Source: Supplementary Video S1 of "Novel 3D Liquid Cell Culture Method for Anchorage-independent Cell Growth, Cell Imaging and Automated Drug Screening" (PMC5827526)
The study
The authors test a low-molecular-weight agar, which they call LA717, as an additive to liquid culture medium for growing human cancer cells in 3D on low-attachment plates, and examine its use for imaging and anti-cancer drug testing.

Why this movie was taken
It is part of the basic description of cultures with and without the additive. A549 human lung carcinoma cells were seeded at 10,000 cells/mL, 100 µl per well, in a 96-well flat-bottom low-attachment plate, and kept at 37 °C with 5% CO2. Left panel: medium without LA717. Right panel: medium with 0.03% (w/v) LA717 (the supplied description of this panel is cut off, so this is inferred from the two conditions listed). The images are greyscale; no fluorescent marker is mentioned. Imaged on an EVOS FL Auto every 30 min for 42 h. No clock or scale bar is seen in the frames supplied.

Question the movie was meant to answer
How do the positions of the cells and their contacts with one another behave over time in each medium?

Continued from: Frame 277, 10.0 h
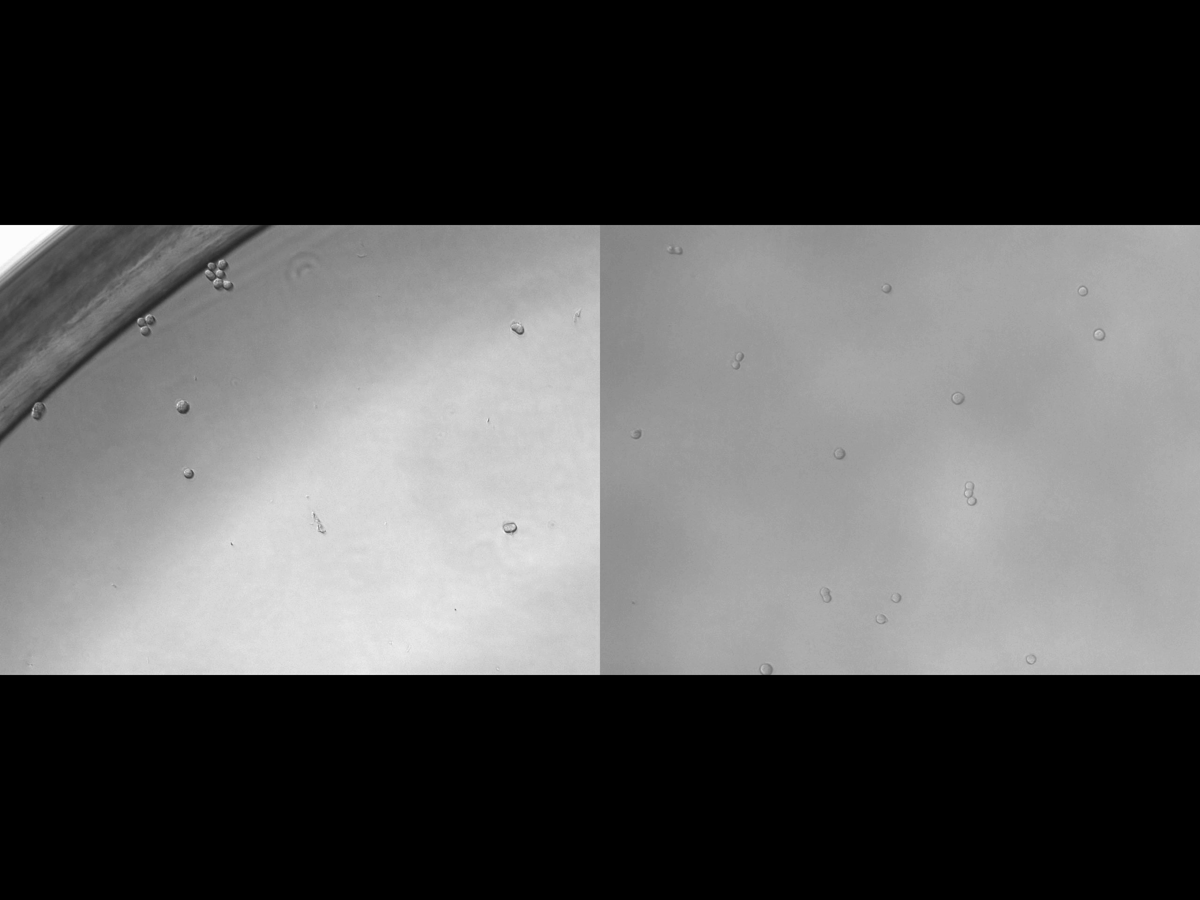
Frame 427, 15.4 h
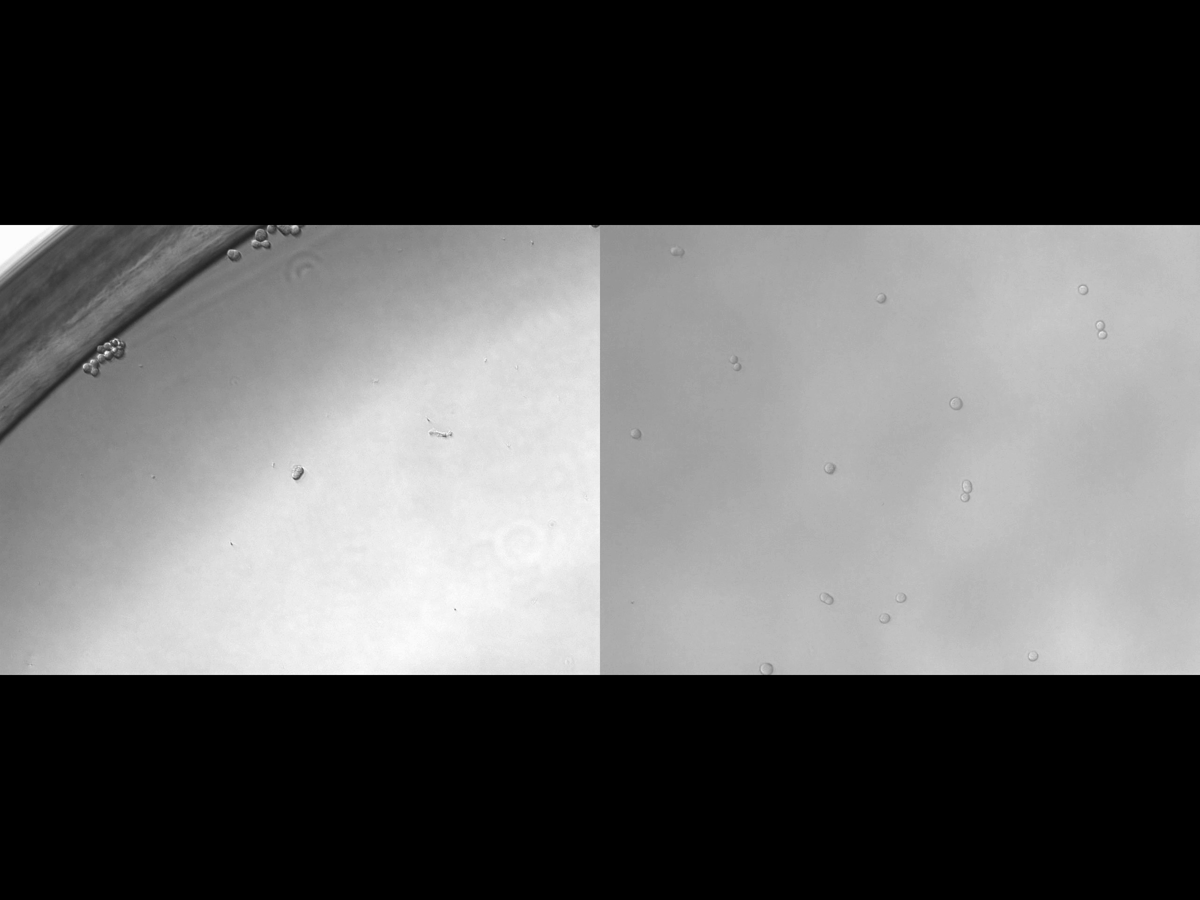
In plain medium, the wall still works as a collecting track, probably because slow circulation keeps feeding it unanchored cells. Two wall groups and two single A549 cells run together into one row by 12.7 h, which then slides out of view. A second gathering of about ten cells follows in two parts, which meet by 14.0 h and form a packed double row by 15.4 h. Its outlines stay mostly round, so these contacts still allow slippage. The small open-well aggregates, by contrast, tumble as single oval bodies: one reaches the wall by 15.4 h, and the other travels nearly 20 diameters intact. This supports firm adhesion and probably early compaction. The loose filament passes it going the other way, favouring layered flow.

With LA717, another single cell divides between 10.9 and 11.8 h, and its daughters pivot but stay joined. In the mixed trio the two contacts part ways. By about 10.8 h the sisters share one smooth oval outline with a faint seam, whereas the neighbour that met them remains a separate bead behind a deep notch, still so at 15.4 h. Sisters probably widen their contact faster than cells that merely meet. Most cells move a diameter or less, and no new encounter occurs, so division remains the main source of contact.

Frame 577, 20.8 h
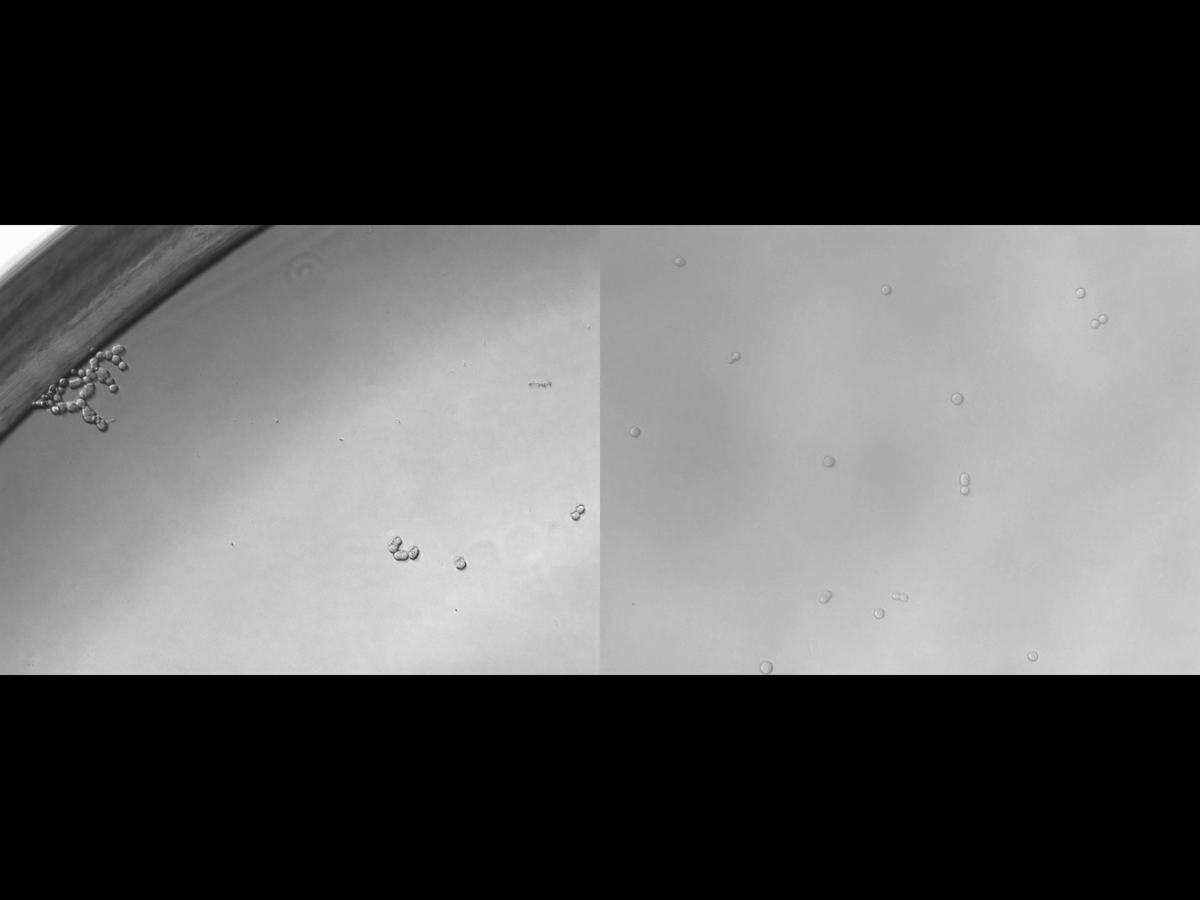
In plain medium, wall transport now ends in a pile-up rather than a procession. The leading A549 group slides down the wall by 16.3 h, then barely advances, perhaps against cells out of view or where the flow weakens. A second group reaches it by about 19.0 h, when the oval aggregate also seems to dock, and a third joins by 19.9 h. The result is a mass of at least 30 cells with arms and an internal gap by 20.8 h.

The building blocks have changed, however. The second group arrives partly as a smooth, winding band in which single outlines are hard to follow, and much of the mass is made of elongated bodies rather than the distinct round cells of the early wall clusters. Neighbours have probably broadened their contacts, some of them perhaps sisters, while links between these units stay narrow and flexible. Local compaction thus proceeds although the whole mass stays open.

Meanwhile a new open-well cluster of oval, partly seamed bodies drifts wallward. One body beside it falls behind by several diameters while the rest stay linked in an arc, so travelling close together does not ensure adhesion.

With LA717, another cell divides between 18.1 and 19.0 h, and its daughters stay close. Older pairs mostly just pivot, one perhaps end-on, and no separate families meet.

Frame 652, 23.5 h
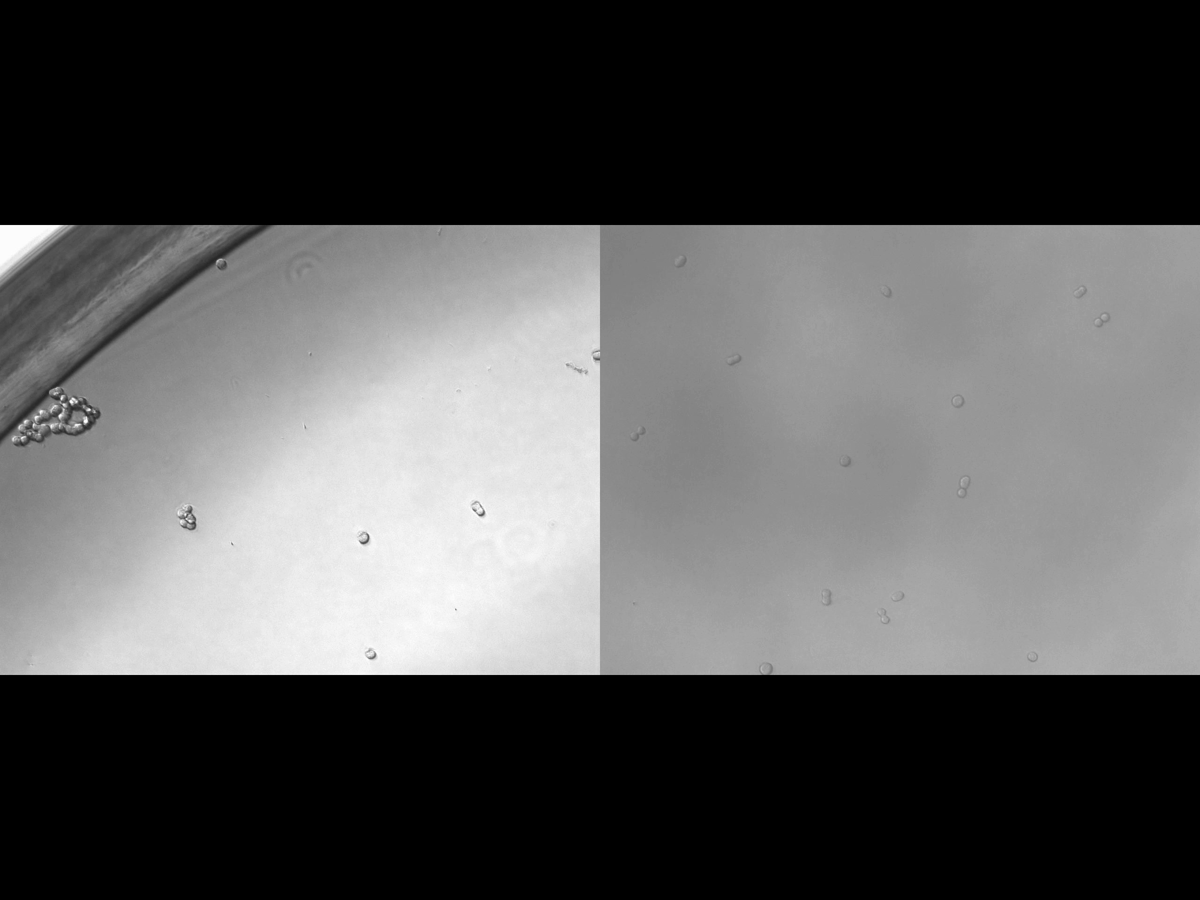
In plain medium, A549 contacts act as hinges, letting an open group fold before it can become a tight aggregate. The drifting arc bends inward by 21.7 h, its ends meet by 22.2 h to enclose a small gap, and by 23.0 h it is a dense clump, probably as new cadherin contacts form between the ends, though tumbling may exaggerate the tightening. It covers about 17 diameters wallward, roughly twice as far as the single body and the pair behind it. Part of that lead is position, since bodies here speed up as they near the wall, but it also seems faster than smaller ones did at similar distances. A taller cluster may reach faster-moving fluid, or larger bodies may roll faster down a slight slope. The wall mass creeps on and pulls in its arms after 21.7 h, yet keeps an internal gap.

With LA717, a burst of divisions doubles the number of families. Sister pairs appear at 21.7, 22.2 and 23.0 h, and a fourth cell is two-lobed by 23.5 h. Daughters stay together, and neighbouring families remain apart. The first of these pairs has already drawn into a short oval, so its contact is probably widening soon after cytokinesis.

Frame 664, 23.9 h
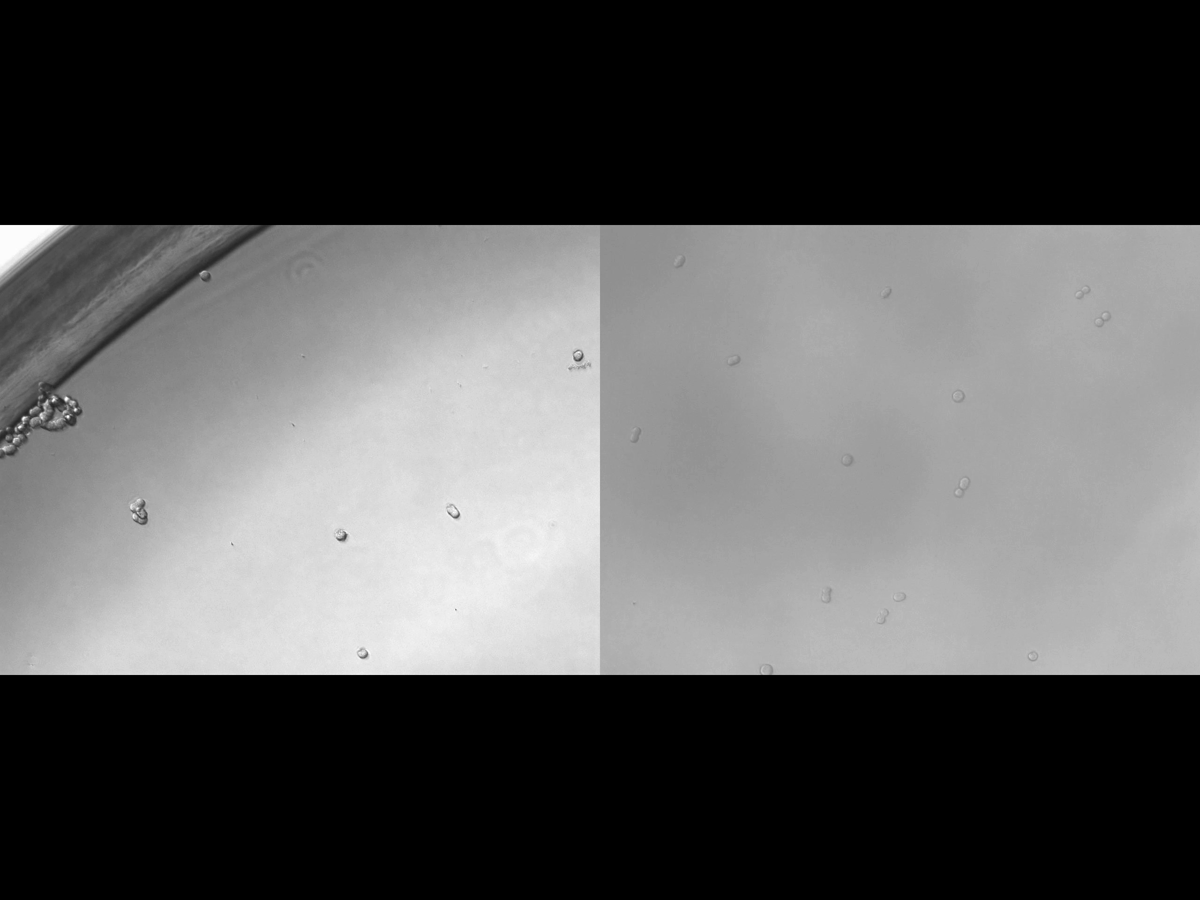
In plain medium, the folded A549 clump travels about four diameters wallward, against about two for the single cell and the pair behind it, and less than one for another single cell farther from the wall. Most of that ordering follows distance: the clump is about 12 diameters from the wall, the single cell and pair 23 to 27, and the slowest cell the farthest. The clump still outpaces what smaller bodies did at its distance, so faster fluid higher up, or rolling, may add to its lead. The clump stays whole but looks longer and more lobed, so its dense outline at 23.0 h was probably partly a matter of viewing angle or loose packing, not settled compaction. The pair keeps one oval outline as it drifts, consistent with firm adhesion. The wall mass slides on, partly out of view, and a single cell follows along the wall behind it.

With LA717, the two-lobed cell resolves into two small, round, touching daughters, so it was finishing cytokinesis. Other cells shift less than a diameter, sister pairs pivot but stay joined, and no separate families meet.

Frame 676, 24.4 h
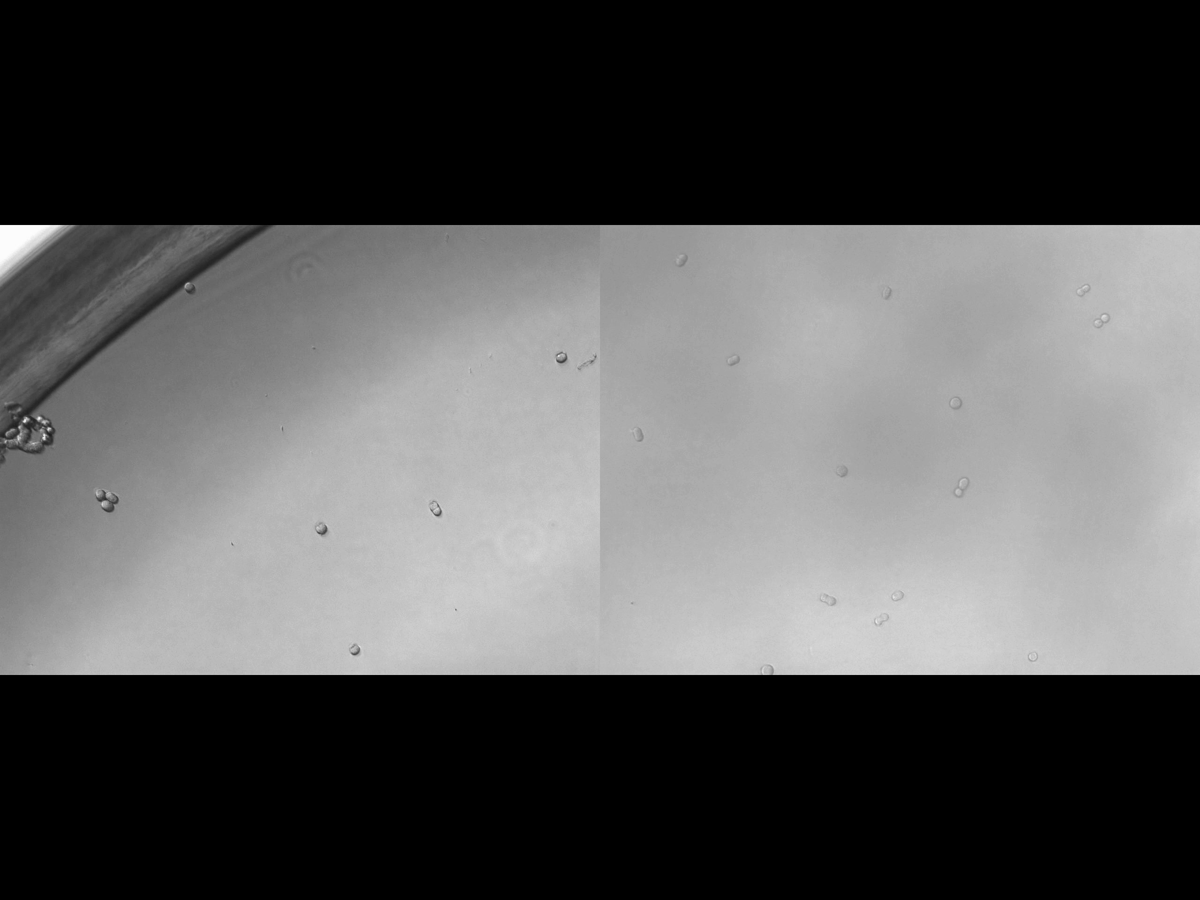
In plain medium, the small open-well cluster behaves as a few tight units on loose hinges. It travels about three diameters wallward and turns, now showing three smooth, oval A549 bodies, each perhaps more than one cell, with deep notches between them. Its dense outline at 23.0 h was therefore not settled compaction of the whole. The pair behind it keeps a smooth oval outline, with a straight seam now visible across its middle. Its cells probably share a broad, flattened cadherin contact, so adhesion can mature within a small unit while the links between units stay flexible. A sister pair after division would look similar.

Single cells move roughly one to two diameters wallward, while the filament beside one drifts the other way, again favouring layered flow. The wall mass slides about three diameters, drawing into a tighter loop around its gap.

With LA717, cells shift about a diameter or less. One sister pair swings by more than a quarter turn without parting, so the additive holds position better than orientation. No new division or encounter is clear.

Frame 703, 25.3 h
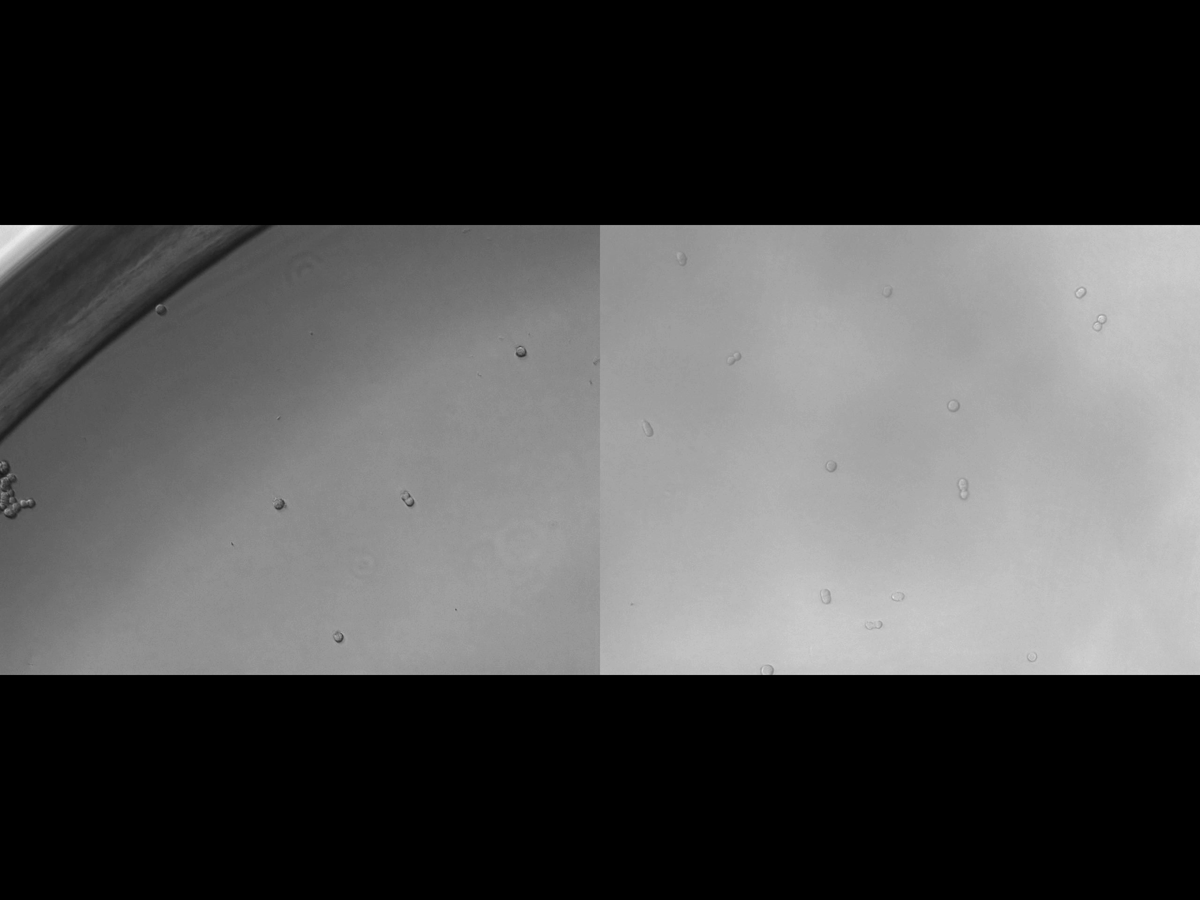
In plain medium, the drifting open-well cluster has reached the wall mass, so aggregates grow by collecting other aggregates as well as single A549 cells. It covers about five diameters in half an hour and by 24.8 h sits against or just beside the mass. The tighter loop seen at 24.4 h has meanwhile opened into ragged arms, so its packing was reversible and its contacts still hinge. By 25.3 h much of the mass is out of view and the cluster can no longer be picked out; it has probably been incorporated, but adhesion is unproven. The open-well pair keeps its seam and stays joined. A single cell ahead of it travels about four diameters against its two or so, but that cell is nearer the wall, where everything moves faster, so the difference says little about size.

With LA717, the pair born at 22.2 h turns side-on and shows two touching lobes at 25.3 h; no cell divides. Other pairs pivot, one apparently toward end-on, while positions shift about a diameter or less and no separate families meet.

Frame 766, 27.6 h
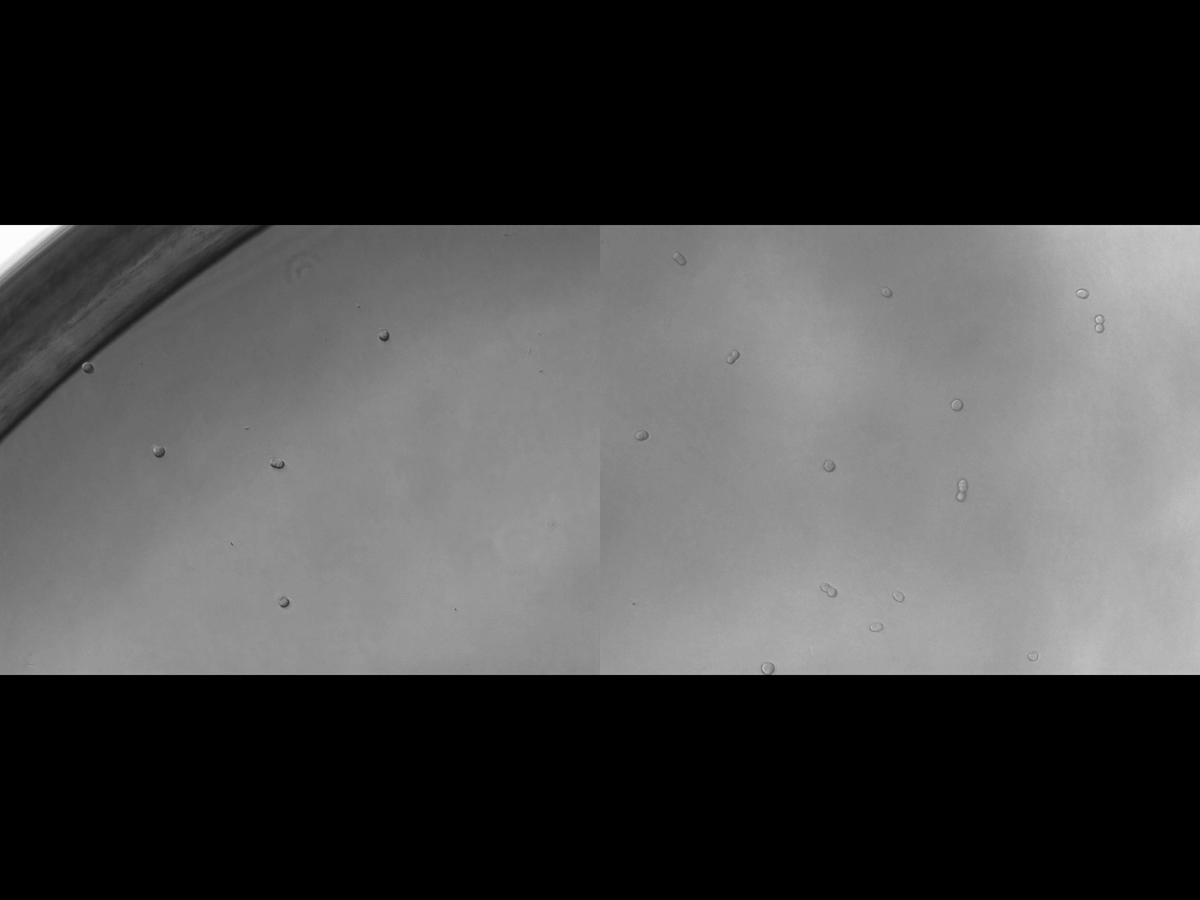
In plain medium, the unanchored A549 cells are still drawn to the wall, and each quickens as it gets nearer. The pair and two single cells each cover about 11 diameters wallward, their pace creeping up from about four diameters per hour to five or six, while a cell farther from the wall covers only about five and a stuck speck stays still. Independent crawling would not tie speed to distance from the wall, so a converging current, or settling down a floor that steepens toward the edge, is likelier. The pair tumbles without parting. A single cell slides about eight diameters down the wall behind the mass, which has left view by 26.1 h, so the cluster's incorporation cannot be tested.

With LA717, the cells hold position to within about a diameter, but the young sister pairs change shape. Those born between 21.7 and 24.0 h were two beads; by 27.6 h they are short, smooth ovals, in the pair two-lobed at 25.3 h too, and they keep that outline while turning. Their contacts have probably broadened, though tilt may add to it. One older pair, born at 11.8 h, is still two beads, so this maturation is not uniform. No new division or encounter is clear.

